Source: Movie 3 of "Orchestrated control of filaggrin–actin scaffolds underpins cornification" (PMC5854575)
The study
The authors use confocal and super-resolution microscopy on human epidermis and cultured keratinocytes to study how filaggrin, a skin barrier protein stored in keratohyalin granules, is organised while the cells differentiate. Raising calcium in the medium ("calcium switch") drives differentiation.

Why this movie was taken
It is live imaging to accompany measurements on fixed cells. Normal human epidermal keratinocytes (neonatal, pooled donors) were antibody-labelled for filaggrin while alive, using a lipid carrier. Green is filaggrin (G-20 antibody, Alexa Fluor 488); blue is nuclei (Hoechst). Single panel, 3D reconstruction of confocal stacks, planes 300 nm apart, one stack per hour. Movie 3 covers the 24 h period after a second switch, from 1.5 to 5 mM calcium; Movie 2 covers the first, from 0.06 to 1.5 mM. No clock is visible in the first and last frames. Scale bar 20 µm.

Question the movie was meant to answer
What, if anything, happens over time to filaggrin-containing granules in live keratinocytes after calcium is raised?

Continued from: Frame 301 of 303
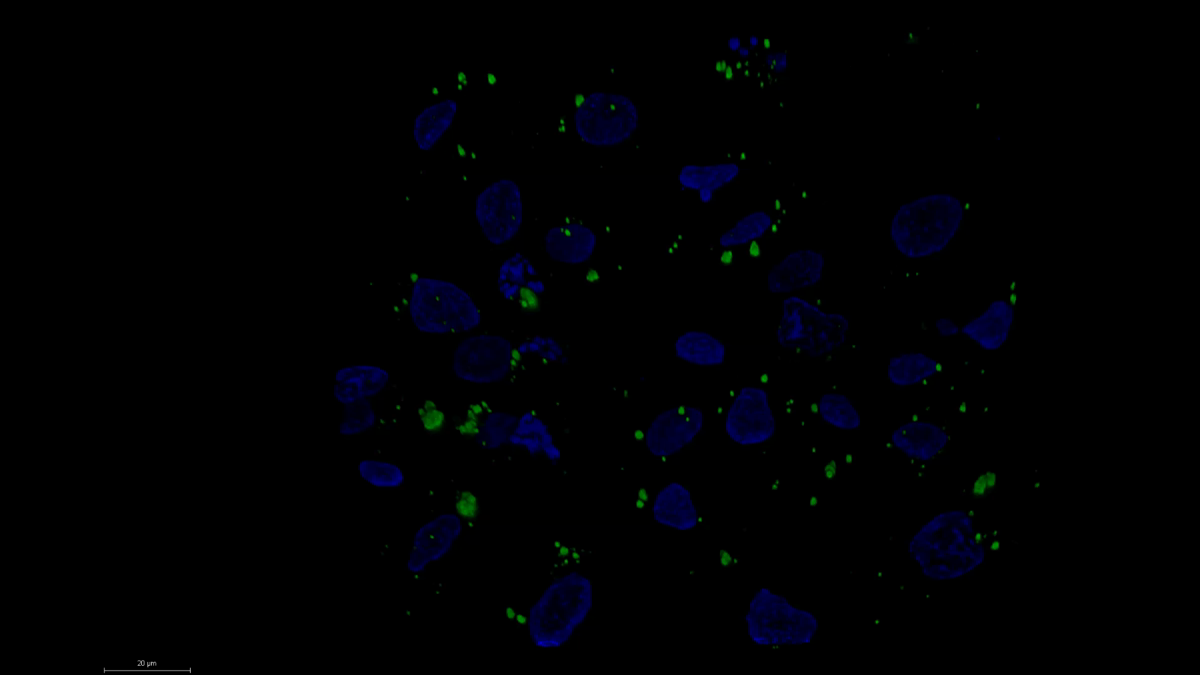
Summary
Keratinocytes store profilaggrin in keratohyalin granules and later process it to filaggrin, which bundles keratin as the cell flattens and loses its nucleus. The movie shows only eleven distinct stacks, with the first held until frame 90, so playback position does not give hours: the stacks span about 10 h if truly hourly, or lie about 2.4 h apart if spread over 24 h.

The cells began with many filaggrin-positive puncta and a few lumpy bodies about 5 µm across. Nearly all nuclei then shrank, most steeply over the first steps (frames 1 to 130), losing about a third of their projected area by the end, while granules mostly stayed near their places. Seven nuclei went further. Four collapsed or fragmented: one beside a granule cluster (frame 130), one against the body marked by the red arrow (151), its neighbour (175) and one at the upper edge (190). Three condensed into strands within a lasting outline: one across the field (130 to 151), a large far-side nucleus and one at the opposite edge (both 175). Most of these changes took one stack interval.

After about frame 211 the culture was nearly static. No broken nucleus recovered or divided. Their Hoechst signal fell by roughly 10–40% from frame 190, against about 6% in most intact nuclei, so DNA loss was partial at most. Most filaggrin bodies outlasted these events. This could be stalled cornification, apoptosis or phototoxic damage.

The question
The movie answers it partly. Most filaggrin-positive bodies persist, with no clear growth or general dispersal and no certain fusion (frames 1, 109, 301); the large aggregates are already there at the start. Countable bodies fall from about 143 to 120 and total signal by about 15%, which bleaching, loss from the imaged volume or some merging or dissolution could explain. A minority change: the marked body becomes a wedge in a chromatin gap (151–211), a cluster shows more granules as its adjacent nucleus collapses (109 versus 130), an elongated punctum becomes one rounder granule (190 versus 211), and one isolated body near the upper edge fades after earlier fluctuation (211 versus 253). These could be deformation, fragmentation, merger and dissolution, but uncovering, reorientation or depth changes could explain the last three.

Some condensing nuclei touch large filaggrin bodies, but the one across the field has only small puncta, and other large bodies lie by nuclei that stay whole. The movie cannot show that filaggrin causes breakdown or enters the nucleus. Sparse stacks, possible endosomal antibody and no constant-calcium control limit the answer.

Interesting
Nearly all nuclei shrink, many before any collapses (frames 1 to 109). Nuclei also shrink in the companion movie of the first calcium switch, by about 40%, so the response is not specific to 5 mM and may reflect differentiation, osmotic change or the stress of live imaging. I am confident the outlines shrink, but not of the cause. Nuclear volumes from a histone reporter, with constant-calcium, osmolarity-matched and unlit controls, would test it.

Collapse is fast, but much of the chromatin remains (151 to 301). Live human epidermal equivalents also lose Hoechst signal slowly after cornification (PMC7099034), so persistence alone does not rule cornification out. I am confident of the persistence, moderately sure of the selective dimming, and not of the death pathway. Caspase-3/7 and caspase-14 reporters, TUNEL, DNase1L2 staining and Hoechst-free controls would separate the explanations.

The marked body changes shape as its nucleus condenses (130 to 211), so it may be a deformable condensate moulded by, or indenting, the nucleus. I am moderately sure of the contact and shape change, less of its mechanics. Tagged filaggrin with a lamin reporter, photobleaching recovery, LAMP1 co-labelling and faster stacks could test this and exclude a lysosome.

